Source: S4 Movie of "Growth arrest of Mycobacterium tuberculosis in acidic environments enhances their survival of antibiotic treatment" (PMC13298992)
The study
The authors use single-cell imaging to ask how individual Mtb bacteria adjust growth in mildly acidic medium, and whether growth state matters for antibiotic survival.

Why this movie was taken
It follows individual bacteria after the cell wall-targeting drug ethambutol. Wild-type CDC1551 was adapted to pH 5.9 for 4 days; the fluorescent D-amino acid HADA (100 µM, shown green) was added for the last 12 h. HADA-positive cells are scored as growing before drug, HADA-negative cells as nongrowing. The blue image appears to be the brightfield channel. Cells sit in a microfluidic device with viewing chambers 60 µm across and 0.8–0.9 µm high, at 37 °C under continuous medium flow. The experiment was 2 days of 245 µg/ml ethambutol at pH 5.9, then 8 days in drug-free unbuffered medium. No clock or scale bar is visible in the two frames seen; the frame interval, and whether the 66 frames include the drug phase, are not stated.

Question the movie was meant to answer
After ethambutol, do any bacteria resume growth, and how does this relate to their earlier HADA labelling?

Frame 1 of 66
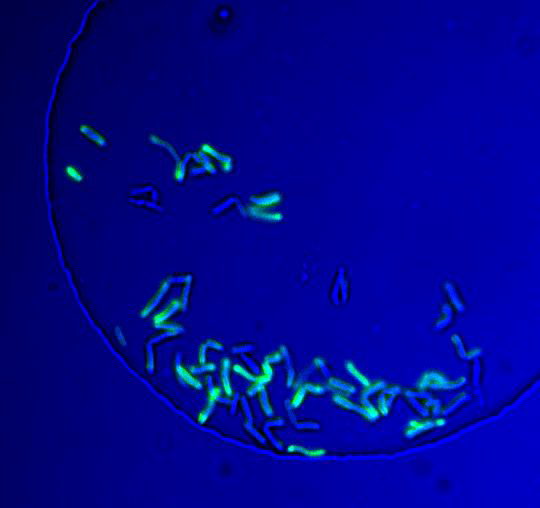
These rod-shaped Mtb cells are living, or at least persisting, in a shallow chamber that holds them in roughly one layer while medium flows. Mycobacteria are known to elongate by adding new wall near their poles; after division, daughters often snap into a V yet stay attached (in M. smegmatis, PMC4999543), which probably explains the many bent and V-shaped pairs here. HADA enters peptidoglycan where wall is being built or remodelled, so its signal records wall synthesis over the 12 h labelling window rather than growth at this moment.

At pH 5.9 the population is mixed. Some cells carry strong HADA, several brightest toward one end, as polar insertion predicts, while others are faint and some show almost none, including the V-shaped pair standing apart from the main group. Because bright and dark cells lie side by side in the same medium, the difference probably lies in the cells rather than their surroundings. Dark cells may be arrested but viable, or already dead; this frame cannot separate these.

Ethambutol blocks the arabinosyltransferases that build arabinogalactan, the layer linking peptidoglycan to mycolic acids. In M. phlei it stops wall synthesis at the poles (PMC5296602). Here HADA reaches the ends of most labelled rods, whereas in the paper's untreated control, labelled segments already carry long HADA-free tips at the first frame. If both movies open at the same stage, the drug exposure is probably already over and these cells stopped elongating soon after labelling. The test is which of them later elongate and divide.

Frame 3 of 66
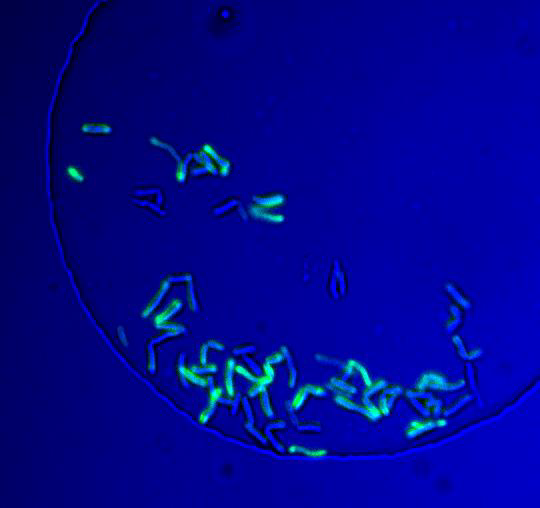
The bacteria show no clear growth, division or lysis over this interval; what changes is how they sit and hinge. Mtb has no flagella, so medium flow and thermal motion probably cause this. A HADA-labelled rod near the chamber wall swivels in place, the isolated dark pair drifts slightly, and the last cell of one linked chain swings outward about its junction. In the main group, a faintly labelled rod swings round to lie end to end with a bright one. Such movement suggests flexible pole-to-pole links and loose contact with the chamber, but says nothing about viability, since dead cells would move too.

Individual cells keep their HADA level and pattern, as expected of label held in stable peptidoglycan. That alone does not show arrest: in the untreated control, growing cells also keep a bright labelled segment and add HADA-free wall beyond it. No such tips have appeared here. If the 66 frames span 8 to 10 days, only about 6 to 7 hours have passed, well under the roughly 20-hour doubling time of Mtb even in good medium. Stasis this early therefore cannot separate drug-arrested, dormant and dead cells.

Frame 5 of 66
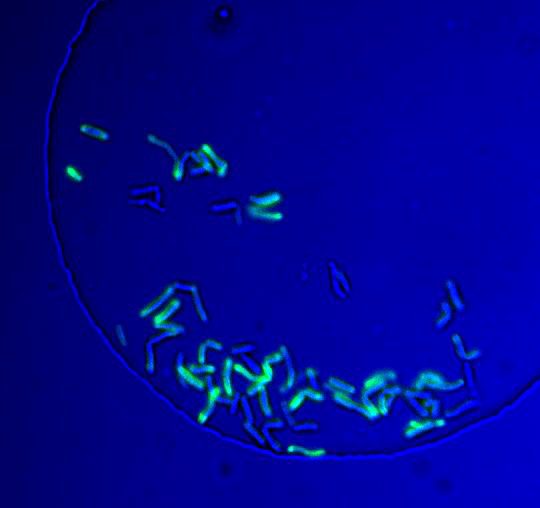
The bacteria remain in stasis: neither labelled nor dark rods visibly lengthen, divide or lyse, and they only pivot about their poles. In the main group, the bright rod and the faint rod have parted. The bright one now lies back against its neighbours, while a faint, bent pair sits beside another labelled V, so their earlier end-to-end position was probably passing contact rather than a lasting link. Other junctions hold while flexing: the end cell of the linked chain keeps swinging outward, and the isolated dark pair tilts as a unit. Waxy mycobacterial envelopes and incomplete daughter separation could both hold cells together this way.

HADA patterns persist, with no new HADA-free tips. If the frames evenly span 8 to 10 days, about 12 to 15 hours have passed since the start. Untreated bacteria in the paper's control gained less than a tenth in total cell length over as many frames, so if both were filmed at the same interval, this is too early to tell arrest from slow growth. Ethambutol, acid arrest and recovery lag remain possible causes.

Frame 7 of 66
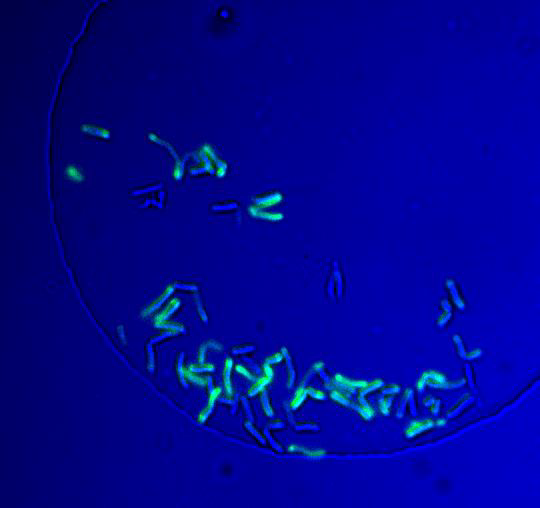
The bacteria are still rearranging rather than growing. In the main group, a strongly HADA-labelled rod swings about one end, first standing away from its neighbours and then folding over onto those on its other side, keeping roughly the same length. That wide arc about a held end suggests a flexible attachment, probably incompletely separated daughter poles or waxy envelope contact. The bright patch where it lands is overlapping labelled cells, not new HADA incorporation. Nearby dark rods also shift into a new V, and the isolated dark pair tilts one way and then back upright while staying joined, so motion does not depend on prior growth state.

No clear HADA-free tips extend beyond labelled wall, as polar growth after labelling should produce. Dimming of a few cells near the chamber wall comes with blur, so it probably reflects focus. If the frames evenly span 8 to 10 days, roughly 18 to 22 hours have passed. Untreated control bacteria had added only about a tenth to their total length by the same frame, so this stasis fits arrest but does not yet rule out growth at the untreated rate.

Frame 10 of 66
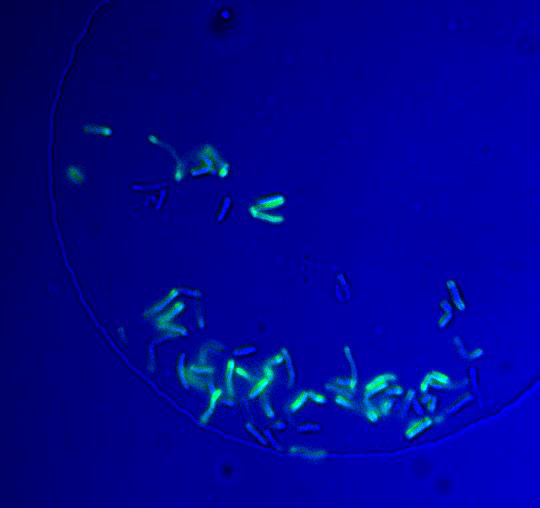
The bacteria are still being moved about rather than growing: no rod clearly elongates, divides or lyses. The strongly HADA-labelled rod that had folded across the main group swings back over and settles against labelled cells on the other side. The bright patch fades where it leaves and appears where it lands, supporting overlapping cells over new HADA incorporation. A faintly labelled bent pair leaves its labelled V-shaped neighbour and joins the adjacent cells, where one long, thin rod then stands out. That rod is more likely part of the pair reoriented or opened out than new growth. Beside the bright V, a dark rod turns about a quarter circle, while the faintly labelled second arm of its pair drops from view as focus falls.

The isolated dark pair looks shorter at the end, but tilt or focus could explain this, so it is not evidence of lysis. The lone rod across the chamber, which stays in focus, holds a length of about 3.5 µm. If the frames evenly span 8 to 10 days, about 27 to 33 hours have passed. Untreated control bacteria gained about a fifth in total length over as many frames, so growth at that rate would just be becoming visible here and is not seen.

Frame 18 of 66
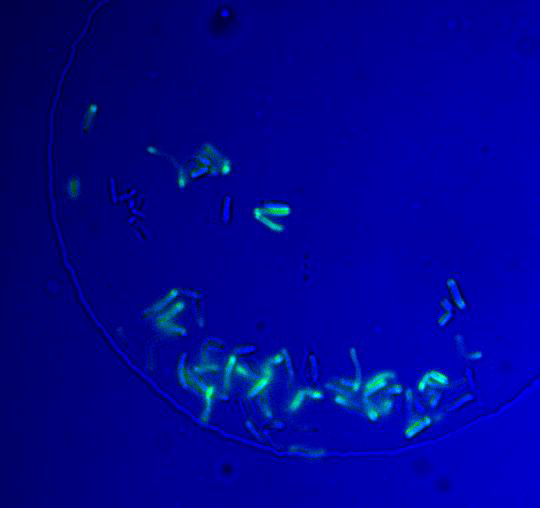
Growth has not visibly resumed: the labelled rods keep their lengths and HADA patterns, with no clear unlabelled tips. The isolated dark pair breaks loose abruptly, moves about three cell lengths toward the main group, then turns and settles beside it. This assumes it is the same pair, but its step-like move suggests weak surface adhesion yielding to flow. It again appears full-length, so its earlier shortening was probably tilt or focus.

The dark chain near the faint labelled cells opens into a zigzag of short segments. Most segments appear within a few frames, so unfolding of already joined cells explains this better than growth, though divisions within the chain cannot be excluded. Two dark cells near the chamber wall lose contrast, which could reflect lysis or a move out of focus.

If the frames evenly span 8 to 10 days, 50 to 63 hours have passed and ethambutol would now be gone. Continued stasis would then point to recovery lag, dormancy or death.

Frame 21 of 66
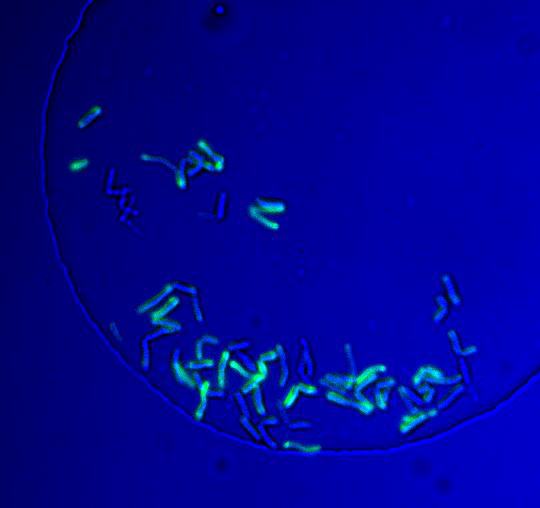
The bacteria still appear arrested, and the new detail comes from a step in focus at the last frame rather than from growth. Several dark rods beside the chamber wall, and a dark bent pair below the linked chain, now show sharp, full-length outlines. Most had left faint traces in the preceding frames, so the contrast loss noted earlier was probably defocus rather than lysis. Intact outlines do not prove viability, though.

The labelled cells sharpen and brighten together in this same step, which is too abrupt and widespread to be new wall synthesis. HADA still reaches the ends of most labelled rods, with no convincing unlabelled tips. The faint rod beside a bright V near the wall was already dimly visible, so it is not an outgrowth.

Two labelled cells nearest the wall swing back and forth without lengthening, consistent with loose tethering. If the frames evenly span 8 to 10 days, about 59 to 74 hours have passed, with no visible recovery in either HADA group.

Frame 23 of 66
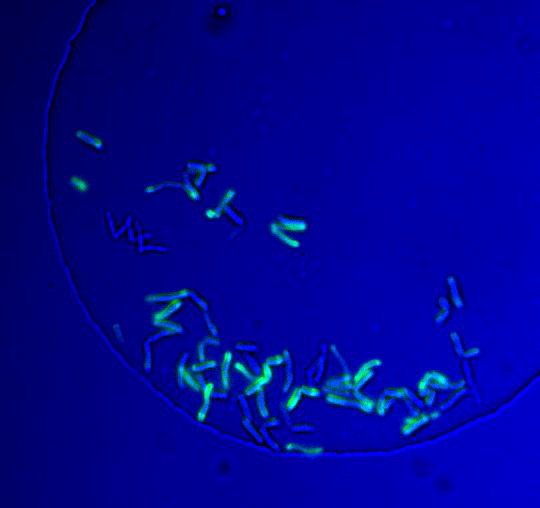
The bacteria still show no convincing growth. Instead, loosely held cells rearrange in a single step. Little moves at first except the two labelled cells nearest the wall, which pivot; then the upper clusters, the dark chain and the bright V all shift toward the crowded group, which itself barely moves. A brief change in flow probably pushed the exposed cells, while crowding or wall contact held the others.

A labelled rod with one bright end now lies against the previously separate dark rod, which still carries its faint second arm, while the cluster above has lost a similar bright rod. The cell therefore probably detached and was carried across, showing that some contacts hold only weakly and that neighbours need not be sisters. The dark chain opens into a clearer zigzag, and its faint end segment becomes distinct, more likely through flattening into focus than elongation.

HADA patterns still reach the cell ends. If the frames evenly span 8 to 10 days, about 65 to 81 hours have passed without visible recovery in either group.

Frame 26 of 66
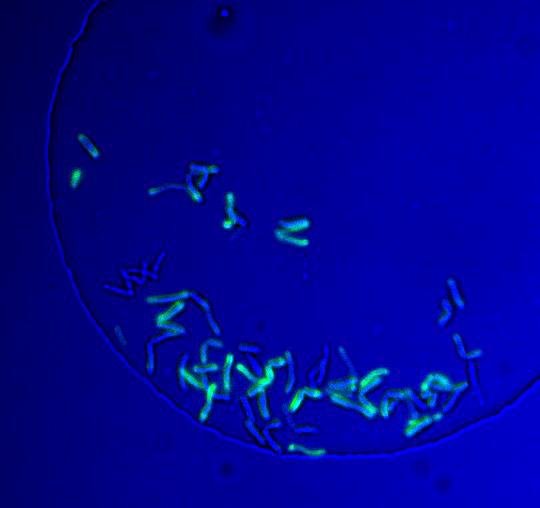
The dark, HADA-negative chain now behaves as one lightly anchored body. It keeps its place at first, then in one step swings through roughly a quarter turn and travels toward the linked labelled chain, still in its zigzag. Its outer segments keep similar lengths, so this is transport, probably by flow, rather than elongation. The whole chain surviving the move suggests firmer pole-to-pole joins than those of the labelled rod that came loose earlier. These are probably sisters that never fully separated, although waxy envelope contact could also hold them.

Earlier in the interval, the labelled rod and the dark pair that it had met folded against each other, so the shorter outline of the pair's dark arm probably reflects overlap or tilt rather than lysis. The labelled cells nearest the wall keep pivoting, while the crowded group barely moves.

HADA patterns persist without clear unlabelled tips. If the frames evenly span 8 to 10 days, about 74 to 92 hours have passed with no convincing regrowth in either group.

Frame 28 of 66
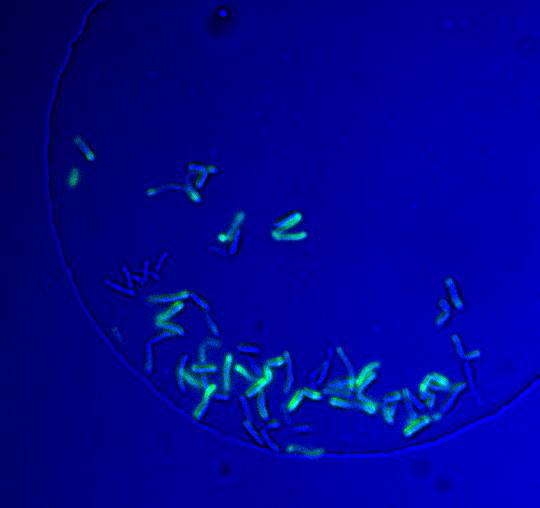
The bacteria still show no convincing growth, and the clearest change is an unfolding. The mostly dark pair that had folded against a labelled rod swings out beside it, showing one intact dark arm with its fainter second arm at the lower end. This supports overlap or tilt, rather than lysis, as the cause of the dark arm's earlier shortening. Because both arms were already present before they met the labelled rod, this is an existing pair opening at its hinge rather than a new division.

The dark chain's zigzag spreads slightly while its segments stay short. The shorter labelled cell nearest the wall turns about a quarter circle and back, consistent with loose tethering. Several cells near the wall dim as they blur, so their HADA is probably not being lost.

If the frames evenly span 8 to 10 days, about 80 to 100 hours have passed, with neither HADA group visibly recovering.

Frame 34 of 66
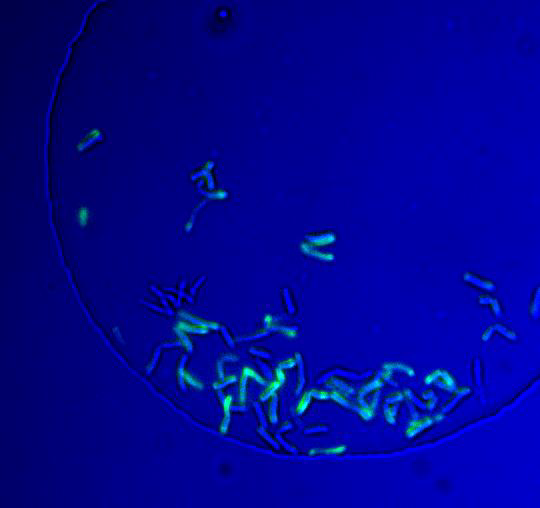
The bacteria remain visibly arrested, but weak contacts are failing and the population is losing cells. The thin, faintly labelled rod standing out from the crowded group comes free and appears briefly, as a bent pair, between that group and the cells beyond it, then is no longer seen. The pair was probably washed away, so cells disappearing here need not mean lysis.

The labelled rod with one bright end then pivots off its dark neighbour, crosses it again, and finally separates. In the last step, nearly all exposed clusters shift together, and even part of the crowded group slides, probably in a flow pulse. The bright-ended rod lands against the end of the linked chain; the bright V and dark zigzag travel intact, again suggesting firmer joins between probable sisters. The faint second arm of the dark pair fades, shows again just before the pulse and is hard to see after it, so it is probably tilting in and out of focus, although loss in the pulse is possible.

HADA still reaches most labelled cell ends. If the frames evenly span 8 to 10 days, about 97 to 122 hours have passed without convincing regrowth in either group.

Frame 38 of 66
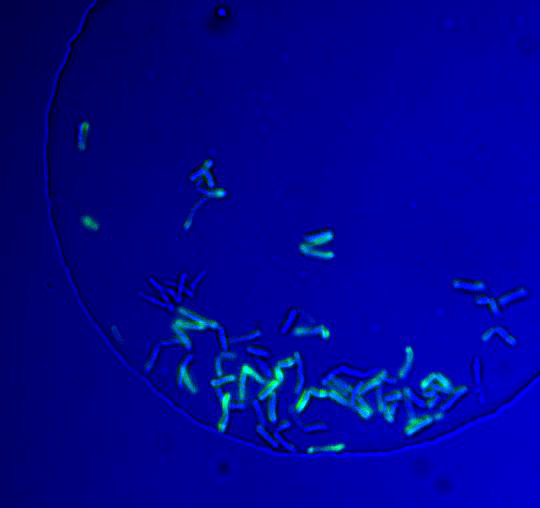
The bacteria still do not visibly regrow; a local cluster instead gains a cell by arrival. A nearly HADA-negative rod drifts in from the chamber's far side over a few frames and comes to rest touching a bent pair. The resulting Y could pass for a new daughter, but this cell was already full-length when it arrived, so touching cells here need not be sisters.

Within the crowded group, a curved labelled rod sweeps outward about one held end, and the labelled rod against the wall swings up and back. Both keep their length, consistent with flexible tethering. The bright-ended rod lets go of the linked chain and settles beside the dark rod it had left, which suggests weak, reversible envelope contact.

HADA patterns persist without clear unlabelled tips. If the frames evenly span 8 to 10 days, about 109 to 137 hours have passed, roughly 90 to 110 of them drug-free, so this is either a long lag, dormancy or death.

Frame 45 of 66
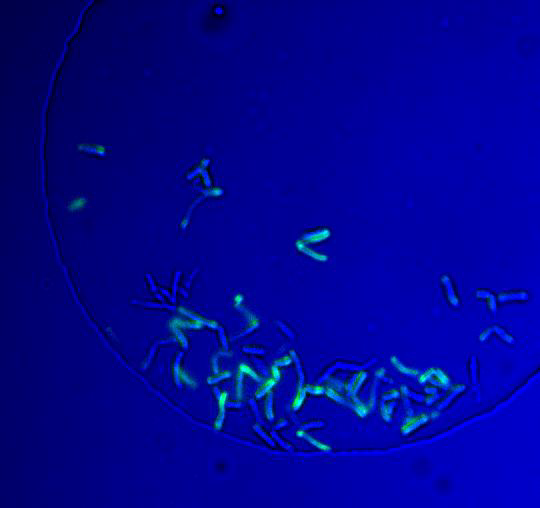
The bacteria still show no convincing growth, and the change is again in which cells touch. The labelled rod with one bright end first turns upright beside its dark neighbour. It leaves abruptly for the linked chain, then swings about its dimmer end, which stays against a chain cell. Repeated partner changes fit reversible sticking of waxy envelopes under flow, rather than sisterhood. The dark rod left behind turns and blurs, so its dimming is not evidence of lysis.

The labelled rod along the wall swings out and settles end to end with a faint rod. This new V looks like a divided pair, but both cells were already full-length and labelled very differently. In the crowded group, the curved labelled rod folds over onto the neighbouring ring of cells, unchanged in length. Across the chamber, the lone rod swings away from the bent pair, also unchanged in length.

HADA patterns persist. If the frames evenly span 8 to 10 days, about 130 to 162 hours have passed, roughly 114 to 130 of them drug-free. Untreated control bacteria had about doubled in total length by the same frame, so growth at that rate should be plain by now. Neither group shows it, though long dormancy and death still look alike.

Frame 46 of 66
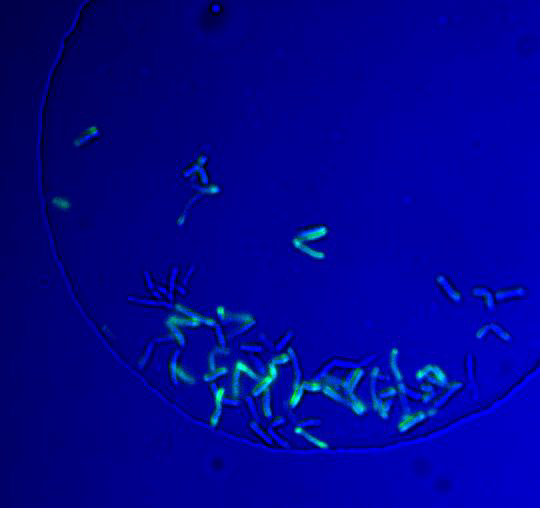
The bacteria still show no regrowth; only contacts change, and one new arrangement imitates growth. In the crowded group, the curved labelled rod that had folded toward the ring of cells swings upright and lines up with a dimmer rod below it. Together they look like one long filament with a bright tip, but both were already present and HADA sits on the supposed new end. New polar wall made after labelling should instead be HADA-poor.

Beside it, a long, faint rod swings its lower end from a bright neighbour to a bent pair, probably another weak envelope contact giving way under flow or thermal motion. The bright-ended rod pivots about its dimmer end toward the linked chain, and the dark rod nearby turns about a quarter circle while staying intact.

This one-frame interval, perhaps 3 to 4 hours, is too short to reveal slow elongation, so it does not change the case for prolonged arrest.

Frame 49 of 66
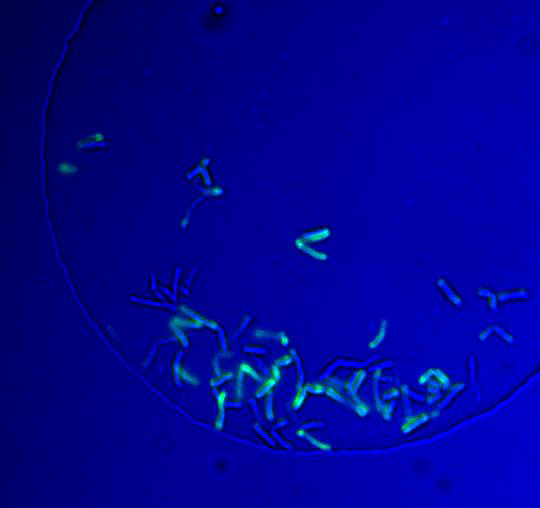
The bacteria still show no regrowth, and the apparent bright-tipped filament comes apart into separate cells. The curved labelled rod first tilts away from the dimmer rod below it, then breaks free into open medium at unchanged length, confirming chance alignment and weak envelope contact.

A dark rod appears in that open medium just before the HADA signal arrives there. Then the HADA signal has little outline beneath it, while an extra dark rod lies at the end of the nearby dark chain. If the two channels are exposed in turn, these may be the same moving cell rather than a HADA-negative newcomer; a separate drifting cell is also possible. So HADA status is less certain for cells in motion.

The rod with one bright end leaves the linked chain and docks bright end first against the crowded group. The short labelled cell near the wall drifts toward its neighbour.

If the frames evenly span 8 to 10 days, about 142 to 177 hours have passed without visible recovery in either group.

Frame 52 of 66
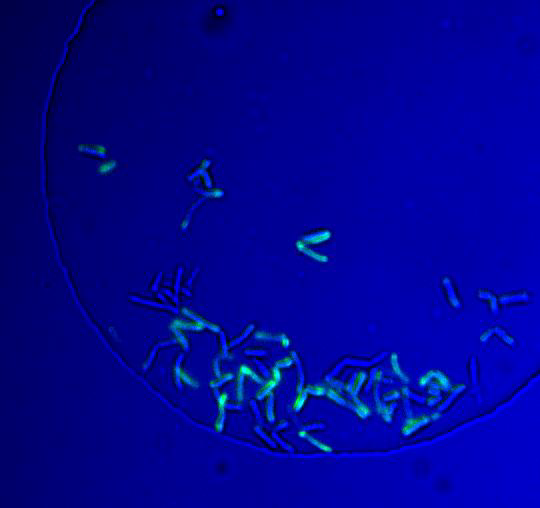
The bacteria still show no regrowth, and the freed, curved labelled rod has been recaptured. In one step its HADA signal leaves the open medium and reappears at unchanged length between the dark chain and the ring of cells, while the extra dark rod at the chain's end vanishes. That pairing favours my earlier suggestion of one moving cell caught in two exposures, rather than a HADA-negative newcomer. The rod then pivots against the crowded group, so the waxy envelope probably sticks again on contact.

The short labelled cell near the wall touches one end of its neighbour, lets go, and drifts round close to the other end. This argues against a lasting tether between them, which I had suggested earlier. The bright-ended rod keeps its place, and the isolated V holds its shape and HADA pattern.

If the frames evenly span 8 to 10 days, about 151 to 188 hours have passed, roughly 140 to 151 of them drug-free, without visible recovery in either group.

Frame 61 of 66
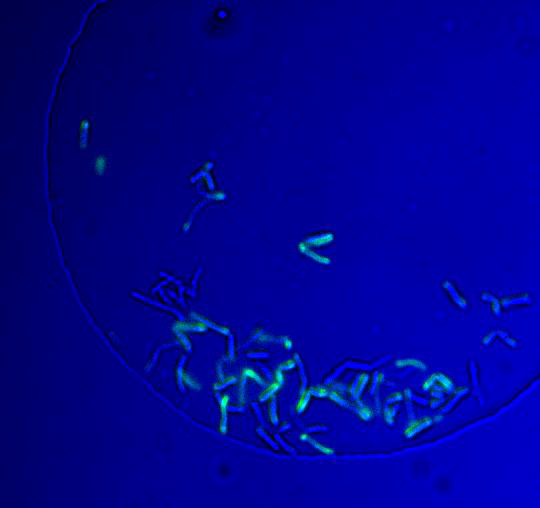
The bacteria still show no regrowth, and their contacts remain weak and reversible. The curved labelled rod swings outward, folds against the ring of cells, stays there for several frames, then comes away again at much the same length. Its HADA signal now sits slightly off a dark outline, again consistent with one cell moving between exposures.

The HADA-negative cells beside the linked chain fold in one step from a fan into a crossed cluster, and a dark rod nearby folds toward the bright-ended rod. Its outline largely disappears, but overlap or tilt explains this as well as lysis. The two labelled cells nearest the wall turn and drift apart, further evidence against a lasting tether.

The isolated V and the lone rod across the chamber keep their lengths. If the frames evenly span 8 to 10 days, this interval covers about 27 to 33 hours, and roughly 175 drug-free hours have passed. The untreated control added roughly a fifth to its total cell length over the same nine frames. Neither HADA group visibly recovers here, though deep dormancy and death remain indistinguishable.

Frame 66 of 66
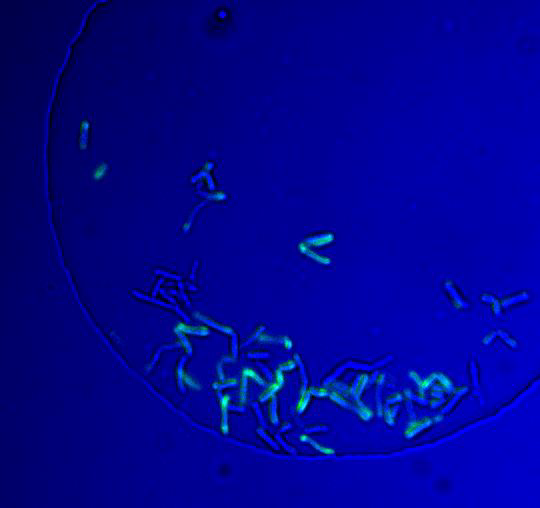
The bacteria end the movie without visible regrowth, and only loosely held cells move. The curved labelled rod leaves the ring of cells, drifts about two cell lengths to lie between the lone rod and a faintly labelled bent pair, returns, leaves again and ends against the ring, at much the same length. It crosses open medium each time, so it is probably drifting and being recaptured by weak envelope adhesion rather than swinging on a tether. The HADA-negative cluster opens into a looser lattice as the adjoining labelled pair shifts and sharpens, so that pair's brightening is probably focus rather than new labelling.

The other rods keep their HADA patterns, without clear unlabelled tips. The lone rod ends slightly shorter than it began, about 3.3 µm against 3.5 µm, whereas untreated control bacteria roughly tripled in total length over as many frames. If the frames evenly span 8 to 10 days, the final drug-free period is about 8 days. In this one chamber, earlier HADA status therefore does not distinguish cells that recover, because none visibly does. HADA has dimmed by about 40% since the start, probably through bleaching or slow label loss, since the cells have not grown. Stable peptidoglycan can keep its label after death, so separating dormancy from killing would need a viability or metabolic readout.

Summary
Mtb elongates by inserting new wall near its poles. HADA marks peptidoglycan built or remodelled during the 12 h before ethambutol, a drug that blocks arabinogalactan synthesis and, in M. phlei, stops wall synthesis at the poles (PMC5296602). At frame 1, HADA-positive and HADA-negative cells share one chamber, so growth state at pH 5.9 probably differed cell by cell. HADA already reaches the ends of most labelled rods, whereas the paper's untreated control opens with long HADA-free tips, so the treated cells probably stopped elongating soon after labelling. Over 66 frames neither group visibly elongates or divides; the lone rod across the chamber goes from about 3.5 to 3.3 µm. Untreated control bacteria roughly tripled in total length over as many frames.

What changes is contact. Cells pivot from the start; a dark pair breaks loose by frame 18, and a dark chain is carried intact by frame 26. A faintly labelled bent pair is probably washed away by frame 34, and a nearly HADA-negative rod arrives by frame 38. Flow and thermal motion probably drive this, without cell motility. HADA patterns largely persist to frame 66 while dimming by about 40%, probably through bleaching or slow label loss. The pattern argues for arrest because no HADA-free tips appear; persistence alone would not, since growing control cells also keep their labelled segments.

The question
Partly. In this chamber, no bacterium visibly resumes growth, whether HADA-positive or HADA-negative. Frames 1 and 66 show it best: the isolated labelled V and the lone rod across the chamber do not lengthen, and most labelled cells show no clear unlabelled tips. Frames 38, 46 and 49 show that apparent new daughters or filaments are existing cells touching.

The movie therefore cannot say whether earlier labelling predicts recovery, because there is no recovering cell to compare. Dormancy and death look alike, slow growth in crowded or blurred cells could be missed, and other chambers may differ. The control's opening suggests the drug phase came before frame 1, but timing is unstated. Control bacteria doubled about every 40 frames, which would be about 5 days if the frames span 8 days. Either recovery is slow even without drug or the frames are closer together than assumed, so comparison frame by frame with the control is safer than any count of hours, and itself assumes equal intervals.

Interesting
1. Joined cells often share HADA status: both arms of the isolated V are labelled, while the dark chain is uniformly dark. Sisters may inherit growth state, although the linked chain is mixed, one pair joins a dark arm to a faintly labelled one, and touching does not prove kinship. Low confidence. Test: track lineages through acid adaptation before labelling, then compare sisters with unrelated neighbours.

2. Some contacts are reversible, as when the bright-ended rod changes partners (frames 23 to 49), while the V and dark chain survive transport. This suggests weak envelope adhesion alongside incomplete daughter separation. Moderate confidence. Test: compare detachment under controlled flow with and without ethambutol, and in mutants lacking surface lipids or septal hydrolases.

3. Most cells keep intact outlines without clear lysis, so non-recovery need not mean rupture. Drug-damaged walls may hold shape after death, or the cells may be dormant. Confidence is moderate for the outlines and low for either cause. Test: add a membrane-integrity dye and an ATP or inducible reporter, and extend recovery.

